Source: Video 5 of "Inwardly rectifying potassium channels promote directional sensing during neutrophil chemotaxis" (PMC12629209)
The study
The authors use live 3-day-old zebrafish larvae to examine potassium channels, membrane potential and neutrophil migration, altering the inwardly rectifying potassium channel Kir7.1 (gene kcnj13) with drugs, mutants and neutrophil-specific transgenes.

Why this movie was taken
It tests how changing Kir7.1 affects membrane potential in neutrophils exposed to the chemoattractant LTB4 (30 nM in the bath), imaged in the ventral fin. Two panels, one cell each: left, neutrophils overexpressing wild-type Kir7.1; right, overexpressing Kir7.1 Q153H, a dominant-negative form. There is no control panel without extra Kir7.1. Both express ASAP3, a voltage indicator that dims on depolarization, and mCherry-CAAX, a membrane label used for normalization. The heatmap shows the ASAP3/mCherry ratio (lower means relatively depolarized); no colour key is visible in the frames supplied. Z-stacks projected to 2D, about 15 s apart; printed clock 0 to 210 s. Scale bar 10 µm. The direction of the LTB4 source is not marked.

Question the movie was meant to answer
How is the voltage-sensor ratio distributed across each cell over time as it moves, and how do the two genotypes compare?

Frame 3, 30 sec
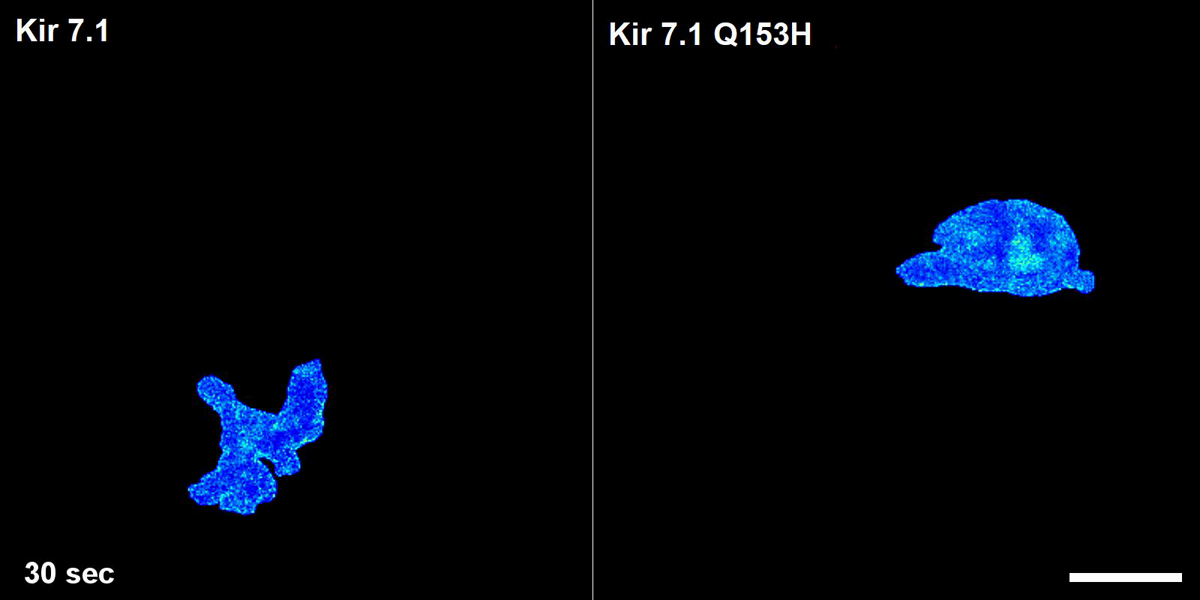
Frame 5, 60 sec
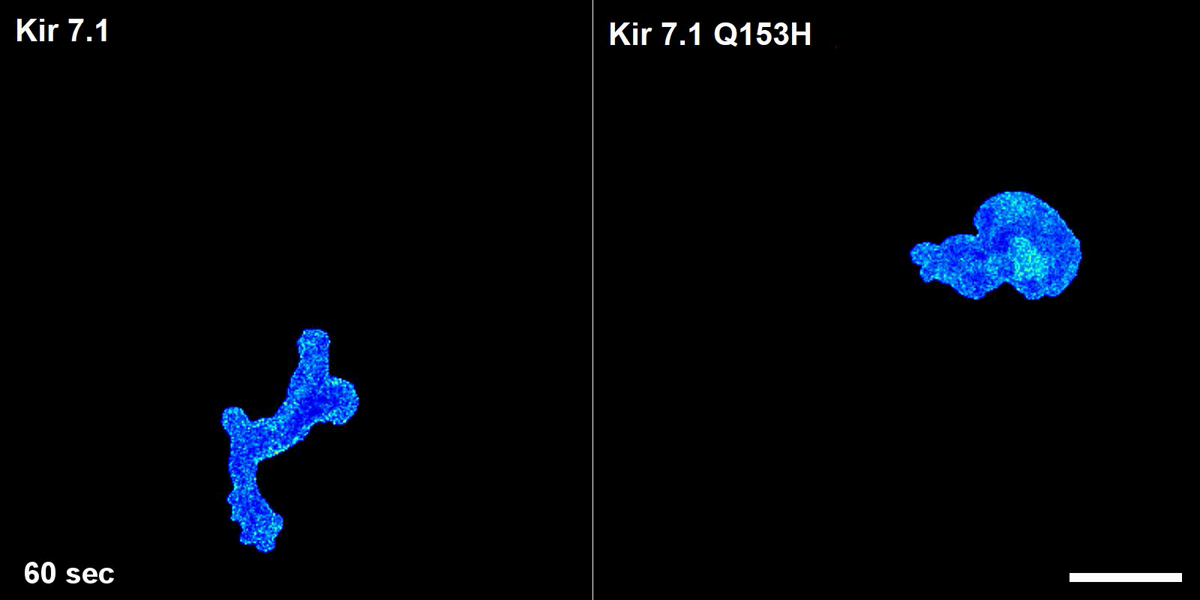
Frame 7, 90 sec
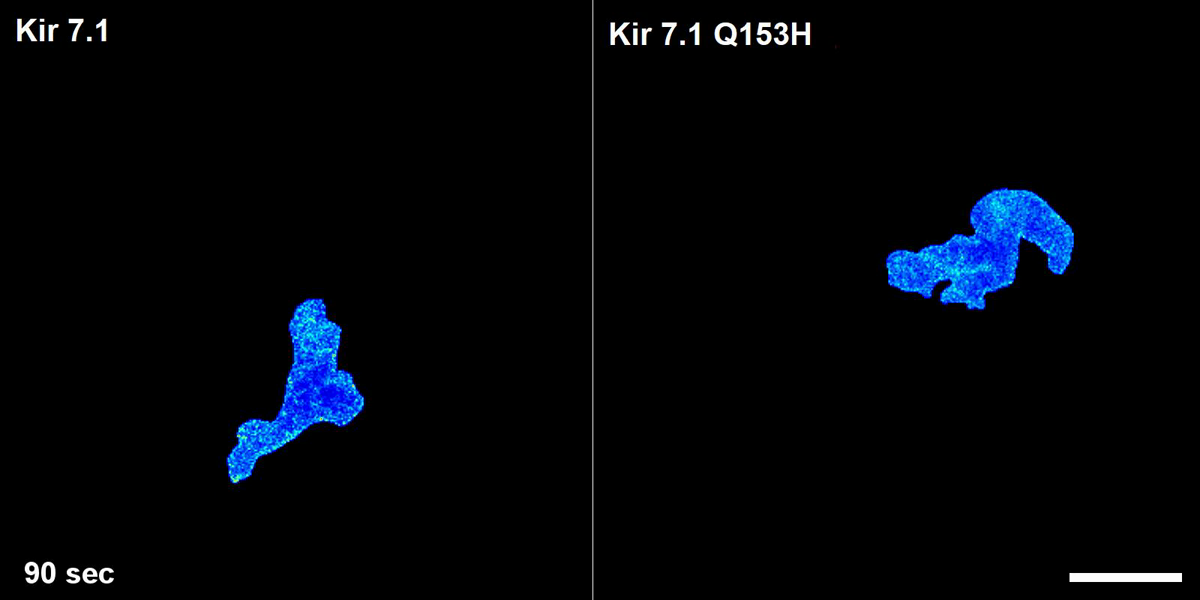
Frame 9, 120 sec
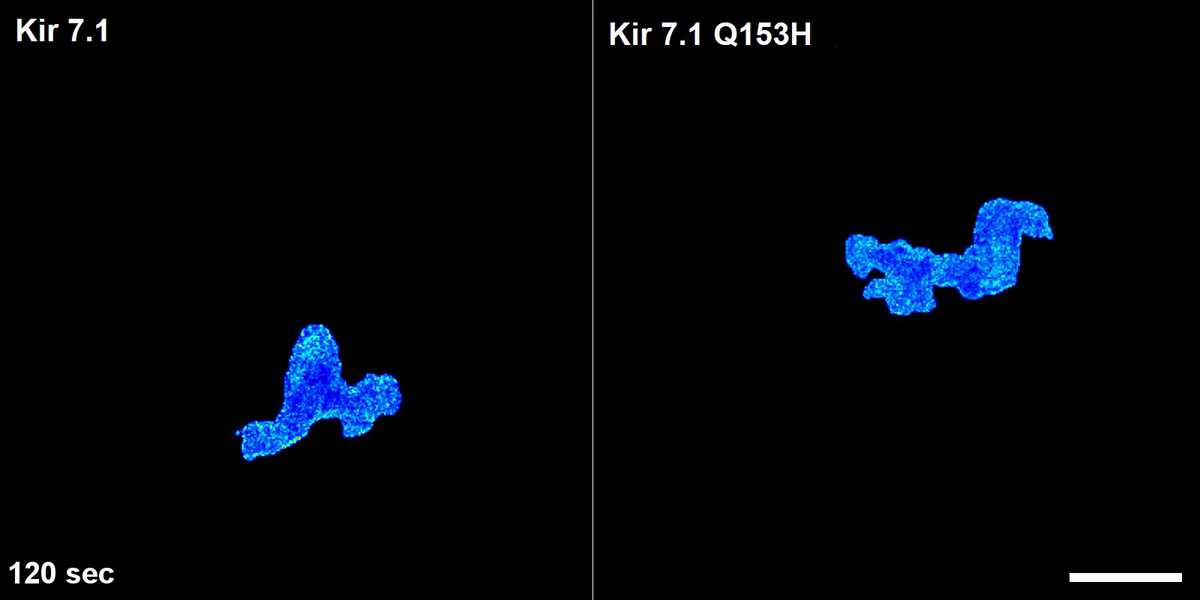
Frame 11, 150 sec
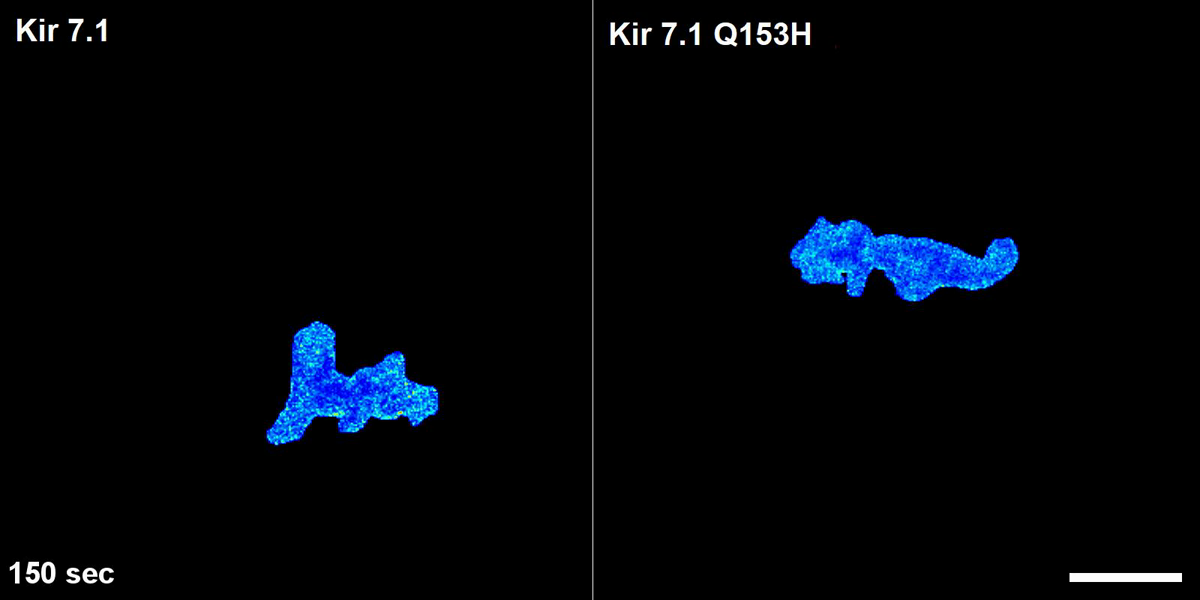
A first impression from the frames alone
The low-ratio zone stays near one tissue site while the cell reorganises around it. By eye, the lowest ASAP3/mCherry zone stays within roughly 2 µm of one tissue position from about 30 to 135 s. Meanwhile the old arm and lower end are withdrawn, and the bulk of the cell shifts several µm into that site. The zone is there before most of the cell body arrives, so it is not simply 'the body'. The notes describe tissue-fixed behaviour for the Q153H high patch but treat this low zone as moving between cell parts. Inference: it could be a local membrane response to a contact site, a thick or organelle-rich part that settles first, or a fixed optical background. Voltage normally equalises quickly across so small a cell, so a standing local voltage difference needs stronger evidence.

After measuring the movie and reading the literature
Low voltage-ratio zone pauses, then leaves with cell
In one crawling fish neutrophil the patch with the lowest voltage-sensor ratio stays put for about 75 to 100 seconds, but it then moves on while the cell still covers that spot, so it probably marks a part of the cell and not a place in the tissue.

This is one neutrophil and one event, and the deciding labels are missing: no tissue landmarks, no nuclear marker and no voltage-insensitive sensor.

A neutrophil crawling through the fin puts out several arms, commits to one and withdraws the rest. The first reader saw its lowest voltage-sensor ratio stay at one place in the tissue while the cell reorganised, and offered three readings: a contact site, a part of the cell that settles first, or a background patch.

The pause is real but less complete than described. From 30 to 135 s the zone spreads 1.2 µm (RMS) while the cell centre moves 7.7 µm, at every smoothing and threshold tried. In 7 of 8 frames it is within 1.1 µm of one site; at 45 s it is 3 µm off. It is also the stillest of ten windows in this cell, and did not recur in Videos 3 or 4.

The tissue-site readings fail on what follows. In 3 of 3 later frames (165 to 195 s) the cell still covers the site, but the ratio there is above the cell average, and the zone is 5 to 8 µm away. An adapting contact response is not excluded, but a fixed background should have stayed low.

So the zone is probably part of the cell. Which part is less certain. It lies within 2 µm of the widest region in 11 of 17 frames, but 2.7 to 6.3 µm from it in the other six. The mCherry label fits somewhat better. In the paper's Fig. 3L, same cell, mCherry is brightest where the ratio is low in about 6 of 8 panels by eye, with ASAP3 nearly even; the two earliest panels are unclear. In Video 4 the zone lies within 1.2 µm of the mCherry peak in 8 of 11 frames.

Two results count against mCherry as the full cause. In Video 4 ASAP3 is also below average in the zone in 11 of 11 frames, and Video 3's heatmap shows no match in 0 of 15. A true voltage dip therefore stays possible, at about 22%; an mCherry-rich body is about 55%.

Uneven red-protein accumulation is a known problem for ASAP3 ratios, and a reviewer raised uneven sensor distribution here. The mid-cell dip is already plotted (Fig. 3K, O). What remains is the pause at the fork, whose length is uncertain because figure and movie times differ twofold. A nuclear or Golgi label in more cells would settle it.

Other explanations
1. Real standing voltage dip carried by the cell body: about 0.22 (cause of the low ratio). For: Fig. 3K mid-cell minimum in WT overexpression, n=15; ASAP3 also low in the Video 4 zone, 11 of 11. Against: Fig. 3L ASAP3 nearly even; focal photostimulation dimmed ASAP3 across the whole cell in the paper; no voltage-insensitive control.
2. Other optics of a deep or wide region (rim-bright ASAP3, projection): about 0.10. For: lowest ratio is in wide parts in 11 of 17 frames. Against: frame 17 stalk.
3. Membrane response to a contact site: about 0.08. For: the pause. Against: frame 4 lapse, zone arrives and leaves along the cell, 0 of 2 repeats. A response that adapts after about 2 min is not excluded.
4. Fixed tissue or optical background: about 0.03. Against: site not low in 3 of 3 later covered frames; Methods say background was subtracted.
5. Chance selection of a still window: explains the apparent significance of the pause, not its existence; tightest of 10 windows.

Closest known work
Nearest: PMC8901740 (opened): red proteins fused to ASAP3, mCherry among those tested, accumulate in neurons and spoil the green/red ratio. Same kind of artefact; there fusions in neurons, here a separate mCherry-CAAX in neutrophils.
PMC12629209 (source, opened): mid-cell dip plotted; no tissue-frame tracking. What is left as new: only the pause of the zone at a fork, in one cell.
PMC13258988 (opened): voltage-indicator light mixes membrane and non-responsive internal signal; perspective, no neutrophils.
PMC12307229 (opened): leukocytes usually place the nucleus forward and reorder organelles under confinement; no voltage.
PMC12880755 (opened): branched zebrafish neutrophils choosing arms; no voltage.
PMC7265309 (abstract only): dendritic cells retract protrusions remote from the MTOC.

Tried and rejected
Tissue registration: impossible, background masked to black; stage drift not excluded.
Thickness as the whole answer: rejected, fails in 6 of 17 frames; "thickness" here is only projected width.
mCherry as the whole cause: weakened, since ASAP3 is also low in the Video 4 zone.
Video 3: my ratio of the displayed channels gives r -0.52 with mCherry, the authors' heatmap +0.40 to +0.43. The sign depends on background or scaling. Panel overlap after alignment is about 0.8 (IoU), so edge zones there are poorly placed.
Zone leading or trailing the centroid: no lag; best at zero (median 1.61 µm).
Q153H panel: localisation error 2-4 µm in 7 of 17 frames, too weak as a control.
Video 6: no ratio panel.

